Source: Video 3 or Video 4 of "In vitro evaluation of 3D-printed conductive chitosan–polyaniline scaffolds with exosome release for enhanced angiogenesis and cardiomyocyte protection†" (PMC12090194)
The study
The authors 3D-print scaffolds from chitosan (CS), with or without the conductive polymer polyaniline (PANI) and exosomes (EXOs) from bone marrow mesenchymal stem cells, and test in vitro how HL-1 cells, a mouse cardiomyocyte line, and human endothelial cells behave on them.

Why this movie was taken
It is part of the calcium imaging of HL-1 cells on different scaffolds. Cells were grown to about 95% confluency and loaded for an hour with Fluo-8, a calcium-sensitive dye (green, brighter when calcium inside the cell rises), then filmed by confocal microscopy. No electrical pacing or drug is mentioned for this recording. There is one panel. The scaffold is either conductive CS–PANI–EXOs or non-conductive CS–EXOs; which of the two is not certain. The small, very bright spots are not identified in the paper. The file has 180 frames of 512 by 512 pixels; frame interval and scale are not given.

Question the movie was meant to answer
Does the calcium signal in HL-1 cells on this scaffold change over time, and if so in which cells, how strongly and with what timing?

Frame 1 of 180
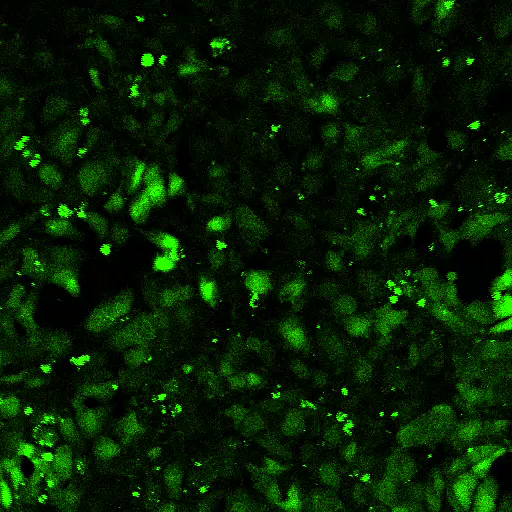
HL-1 cells, a line derived from mouse atrial cardiomyocytes, form a nearly continuous sheet on this chitosan–exosome scaffold, with or without polyaniline. In other HL-1 cultures, cells can fire without pacing: membrane depolarisation opens calcium channels, the entering calcium triggers ryanodine receptors to release more from the sarcoplasmic reticulum, and SERCA and the sodium–calcium exchanger then clear it. Gap junctions carry the excitation to neighbours, so a well-coupled sheet flashes nearly together or as a travelling wave, whereas poorly coupled cells flash independently. The recording tests which of these, if any, happens here.

One image cannot say whether the sheet's calcium is rising, steady or falling. Most cells hold a low, diffuse Fluo-8 signal, while scattered single cells and small clusters, such as the group beside the cell-free gap left of centre, are much brighter. Those cells may be caught in a transient, or may hold chronically high calcium because they are stressed; but Fluo-8 is not ratiometric, so more dye, a rounder cell body or better focus would look the same. Only change over time can separate these. The small saturated specks, some lying against cells, are unidentified; they could be dye aggregates, debris or dye-filled vesicles, and should not be read as calcium events.

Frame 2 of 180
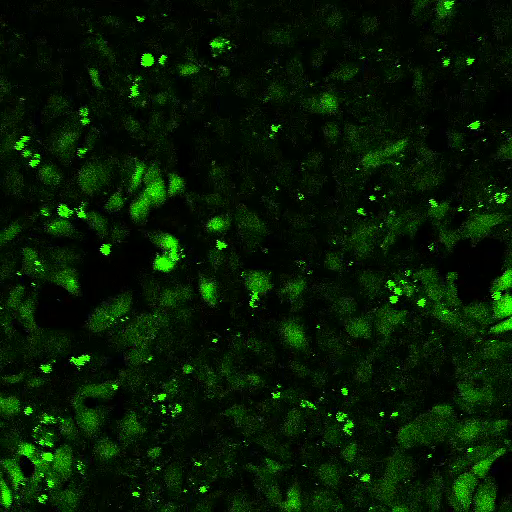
Fluo-8 signal falls across much of the HL-1 sheet in this single step. Dim cells in the centre, lower middle and right lose much of their diffuse signal together, those in the lower middle about 40%, while the bright cells beside the gap lose less than a fifth and keep their shape. A drop shared by so many cells, with no visible front, would fit coupled cells leaving a common calcium transient, as SERCA and the sodium–calcium exchanger clear the cytosol. The first frame may then have caught the sheet with calcium already raised. The bright cells could have higher resting calcium, more dye or slower clearance, and parts of them saturate the detector, which would hide some of their fall.

One step cannot prove this, since early bleaching or video compression could also dim weak cells. A shared rise later would favour a transient; continued fading would not. The unchanged specks are no control, being saturated.

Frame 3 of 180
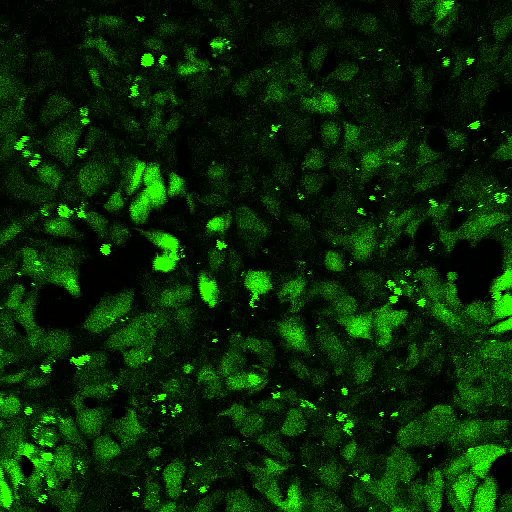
The HL-1 sheet raises its calcium almost everywhere within this one frame step, which is the shared return that favours a transient over bleaching. Cells that had nearly vanished in frame 2 show whole, evenly filled bodies again, while the cell-free gaps stay dark. The rise is uneven: cells in the lower middle about triple their signal and a pair right of centre more than doubles it, whereas the large cell at the lower right rises by about half. Many cells in the upper middle look dim even now, but they brighten by about three quarters, so they join the transient and probably just carry less dye or lie out of focus.

Near-simultaneous firing would fit spontaneous excitation spreading through gap junctions, with ryanodine receptors releasing stored calcium. No front is visible, so any wave crossed the field within this frame step. The bright cells beside the gap also brighten clearly, so they take part as well. A change in illumination or focus, or compression having dimmed frame 2, could still mimic one rise; repeated cycles would be stronger evidence.

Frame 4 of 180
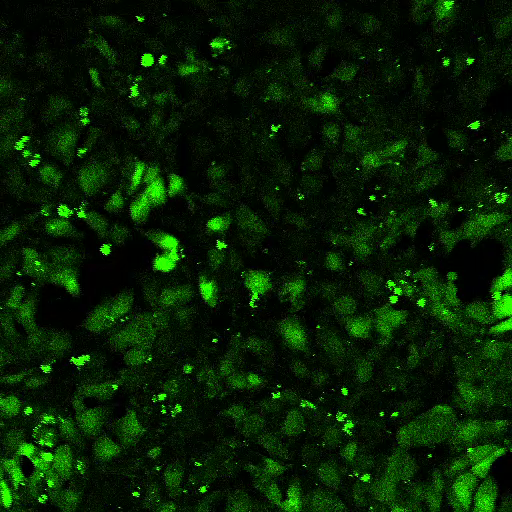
The HL-1 sheet now appears to be clearing the calcium it raised in frame 3: Fluo-8 signal falls across most of the field, but many cell bodies remain visible. That fits the early decay of a shared transient, with SERCA pumping calcium back into the stores and the sodium–calcium exchanger exporting some. The elongated bright cell near the centre and the cluster beside the gap also dim, so bright cells follow the transient too.

The fall is uneven. Cells in the lower middle and the pair right of centre lose much of their signal, whereas the large cell at the lower right and several at the left keep most of theirs. Because cells of similar starting brightness diverge, uniform dimming of the illumination is a poorer explanation, though focus or compression could contribute. The slower cells may have weaker calcium removal or a later peak; with no visible front, this frame cannot tell which.

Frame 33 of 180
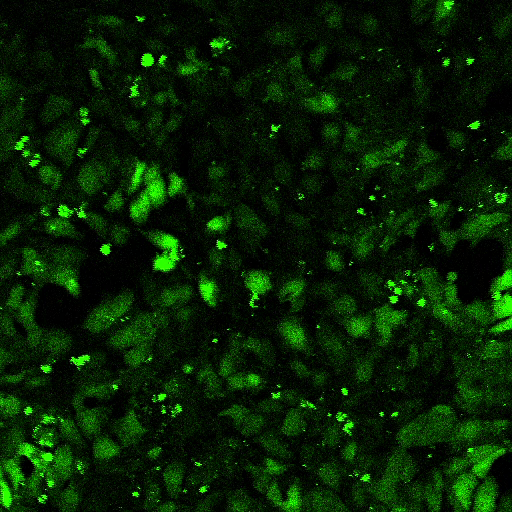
The HL-1 sheet keeps firing as a group, but not on a steady beat. Flashes came 3 frames apart, then paused between frames 9 and 15, then returned 3 to 6 frames apart, the last just before this frame. During the pause calcium fell smoothly, losing roughly 40% of the remaining signal each frame, so the clearance by SERCA and the sodium–calcium exchanger is sampled directly and the flashes are not an aliased faster rhythm. With no pacing mentioned, the firing is probably spontaneous.

Excitation also travels. At frame 19 cells in the right half and along the lower edge had fired while those at the left and upper left were still at their low; the left fired one frame later. At frame 27 the left fired first. Gap-junction coupling of waves from outside the field, or from changing pacemaker sites, would fit.

One small rounded body in the lower middle brightened abruptly at frame 8, stayed bright through the sheet's low and faded by about frame 25: a single slow event outside the shared rhythm. Cells keep their character: the pair right of centre drops quickly, while the large lower-right cell holds its signal.

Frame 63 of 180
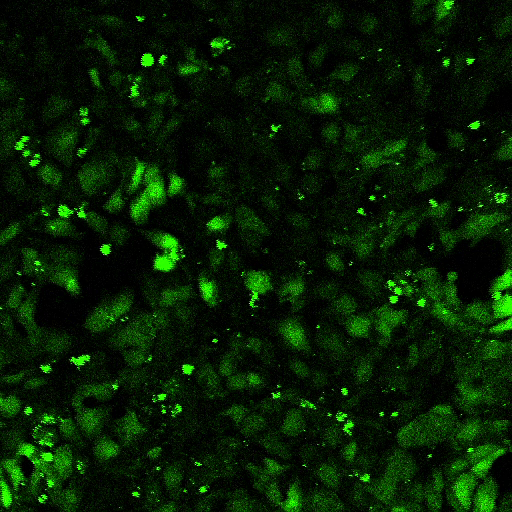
The HL-1 sheet is still firing as a group, now faster, with flashes 3 to 4 frames apart after a 6-frame gap between frames 32 and 38. The last flash peaked just before this frame and cells are one step into their decay, so their modest signal is a matter of phase, with no sign of emptying stores or bleaching.

The leading side has changed. At frames 37 and 41 cells at the right and lower right fired ahead of the left; at frame 51 cells at the lower left fired while the centre and right were still falling, and at frame 58 the upper right fired last. A pacemaker on the left may have taken over, though its site is not in view. The large lower-right cell again retains its signal better than its neighbours.

The small rounded body in the lower middle has flared a second time, rising within one step at frame 60 and staying bright through the sheet's low. A repeated, sudden rise suggests its own slow calcium transient in a cell or fragment poorly coupled to the sheet; drifting debris would not be expected to repeat this in place.

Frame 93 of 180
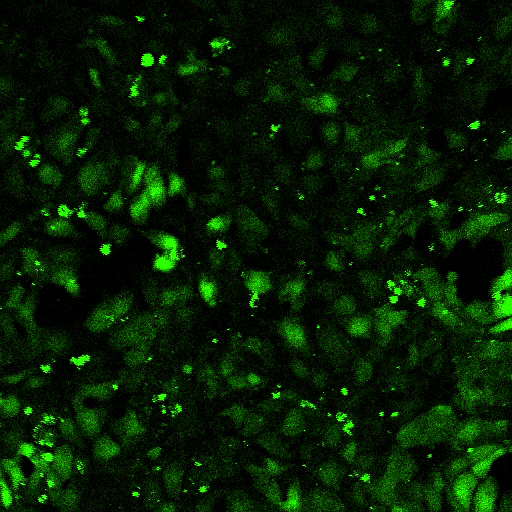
The HL-1 sheet is still firing as a group every 3 to 4 frames, and its calcium handling has not visibly changed: cells pass from peak through partial decay to a low and flare again, the gaps remain open, and the pair right of centre still flares and then drops. This argues against store depletion or substantial bleaching.

Excitation has repeatedly entered from the left. At frame 85 almost the whole left half had fired while the right half was still at its low, and the right followed one frame later. The same order showed at frames 65 and 75, and just before this frame the lower-left cells fired one frame ahead of the rest. Cells in the same rows differ, so line-by-line scanning cannot produce this left-to-right order, although it may skew the front's slope. A wave coupled through gap junctions from a pacemaker at or beyond the left edge would fit.

The round body in the lower middle faded over frames 70 to 80 without leaving its place and ignores the sheet's peaks, as a slow, uncoupled calcium transient would.

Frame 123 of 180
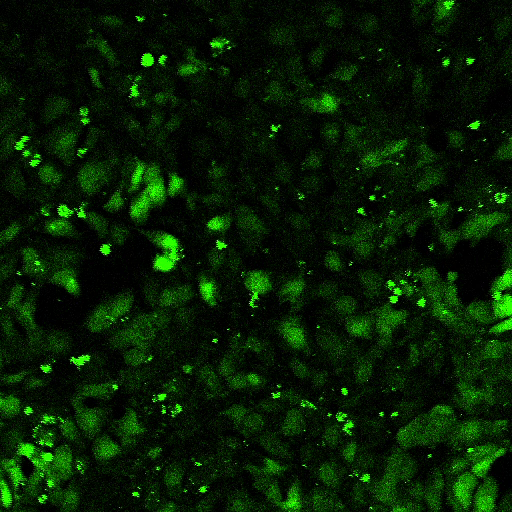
The HL-1 sheet keeps firing as a group with no visible rundown, so its cells are probably still refilling their calcium stores between beats. Its rhythm and direction have shifted. Up to frame 101 flashes came about 3 frames apart and the left side led. After a gap of nearly 5 frames, the flashes from frame 106 to 119 came about 4 to 5 frames apart and the right side led: at frame 118 cells at the right and lower edge had fired while the upper left, including the gap-side cluster, was still at its low. One explanation is that the faster left-hand source fell silent or was blocked, letting a slower source on the right drive the sheet; both would lie outside the field. The latest flash, just before this frame, filled the field within one step.

As the cells begin to dim again, the lower-middle cells and the pair right of centre fall quickly, while the large lower-right cell and those at the lower left keep more signal, as in earlier decays. Cell outlines and attached specks do not visibly shift between low and peak, so contraction is not resolved here.

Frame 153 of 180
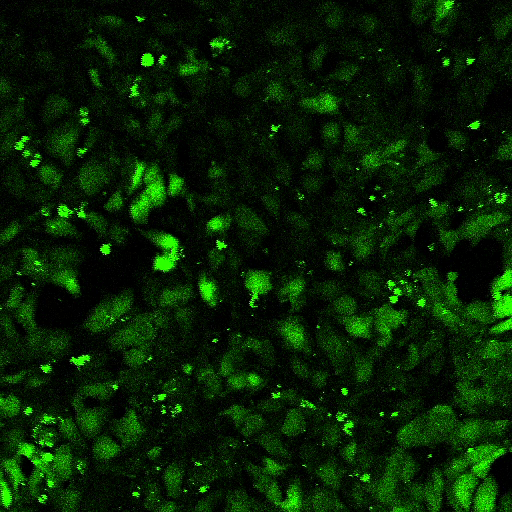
The HL-1 sheet keeps firing as one group late in the recording, with no sign of rundown. Flashes came mostly 3 to 4 frames apart, with a pause between frames 144 and 149 in which calcium fell steadily to a low; the next flash was full-sized, so the stores had stayed loaded. The right side led at frames 134 and 137, but just before this frame the left led again: most cells peaked at frame 152, while the far upper right reaches its peak only now. The irregular intervals and the shifting lead fit free-running pacemaker activity better than an acquisition artefact.

Fluo-8 is slightly brighter than at frame 123 in the pair right of centre and the cells ringing a dark patch in the lower middle. These cells flare and drop quickly, so the difference probably reflects a slightly earlier point in decay. The patch also roughly doubles its faint signal with each flash, unlike the truly dark gap, so it is probably a dimly loaded or out-of-focus cell, or blur from its neighbours.

The rounded body nearby flared a third time at frame 141, again in one step, and faded in about ten frames.

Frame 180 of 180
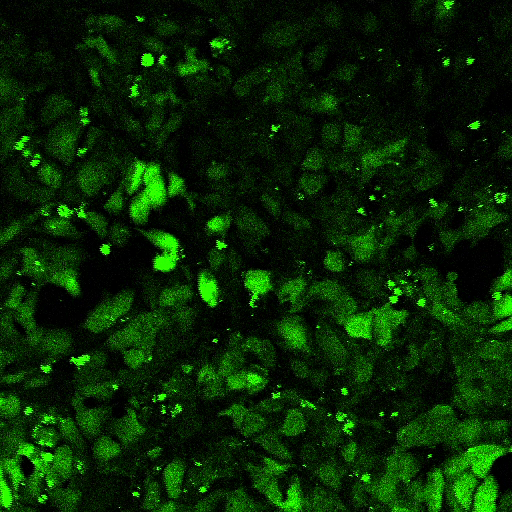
The HL-1 sheet ends the recording still cycling as a group, having flashed every 3 frames or so since frame 155 without rundown: most cells have just risen from a shared low to a peak in one frame step. The pair right of centre and the lower-right cells flare strongly.

The last frame catches a wave partway. Cells at the left, centre and lower right have fired, while those at the far upper right are still at their low. These cells were also late at frame 177 and peaked one frame after the rest, so they probably receive the excitation last through their neighbours. Throughout this stretch, whenever the order can be seen, the left side fires first; at frame 158 nearly the whole left half had fired before the right.

A broad, curved cell above the pair appears at each peak because its calcium rises steeply and clears within about a frame; the rounder cells beside it brighten too and stay in place. No shift of cell outlines between low and peak can be seen, so beating or focus change is not needed to explain the cycles.

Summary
HL-1 cells on this scaffold form a mostly continuous sheet that raises and clears calcium repeatedly as a group. In excitable heart cells generally, calcium entry triggers ryanodine-receptor release, SERCA and the sodium–calcium exchanger then clear it, and gap junctions spread the excitation. The movie shows only the resulting Fluo-8 cycles: 51 flashes in 180 frames. Each cell rises within one or two frames. When the next flash is late, the signal falls smoothly for four or five frames, losing roughly 40% of what remains per frame, so the flashes are not an aliased faster rhythm.

The rhythm is irregular. Flashes come 3 frames apart at first, pause between frames 9 and 15, return 3–6 frames apart until frame 38, and then mostly 3–4 apart, with slower stretches around frames 102–119 and a pause at 144–149. The flashes are also travelling waves caught partway in about half the cycles. Peak brightness is unchanged from the first third to the last, so there is no measurable bleaching or rundown. Real time units are unknown.

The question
Yes, Fluo-8 signal changes repeatedly, and every region of the sheet takes part. Lower-middle cells rise about fivefold from their lowest signal and the pair right of centre about fourfold; the gap-side cluster (partly saturated), the large lower-right cell and the lower-left cells rise two- to threefold. The saturated specks do not follow the rhythm. Timing differs by up to a frame across the field: the left fires first in 18 flashes, the right in 9, and the order is not resolved in the rest. At frame 180 the upper-right cells are dim because the wave has not reached them. Rate in seconds, wave speed and true calcium concentration cannot be measured, and line-by-line scanning hides any vertical order. One panel cannot show any effect of polyaniline. The paper's other Fluo-8 recording flashes exactly every 4 frames, but without frame intervals and scaffold labels the two cannot be compared.

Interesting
First, the leading side switches: right at frames 19–20, left at 27, right at 37–41, left through most of 51–101, right at 105–119 and 134–137, and left from 152 to the end. The slowest flashes, about 4–5 frames apart, are mostly right-led, and left-led ones are mostly about 3 apart. Competing pacemakers outside the field, with the faster usually winning, would fit; intermittent conduction block or a wandering wave could do the same. Wide-field imaging with voltage dye, with and without a gap-junction blocker, would separate these. In HL-1 clones such a blocker slows conduction and can cause block (PMC3938655).

Second, neighbouring cells clear calcium at different rates. During the pauses, cells in the lower middle lose more than half of their signal per frame, while the large lower-right cell loses only about a fifth. The difference repeats; weaker SERCA or exchanger activity, or more dye buffering calcium, could cause it. In HL-1 clones, slower decay accompanied lower SERCA and exchanger transcripts (PMC3938655). Caffeine-evoked release and a ratiometric dye would test it.

Third, one small rounded body in the lower middle flares at frames 8, 60 and 141, each time within one frame, then fades over about 10 to 20 frames, ignoring the sheet. It may be a poorly coupled cell or fragment with its own slow calcium release. Its identity is uncertain; a membrane dye and a viability stain would help.

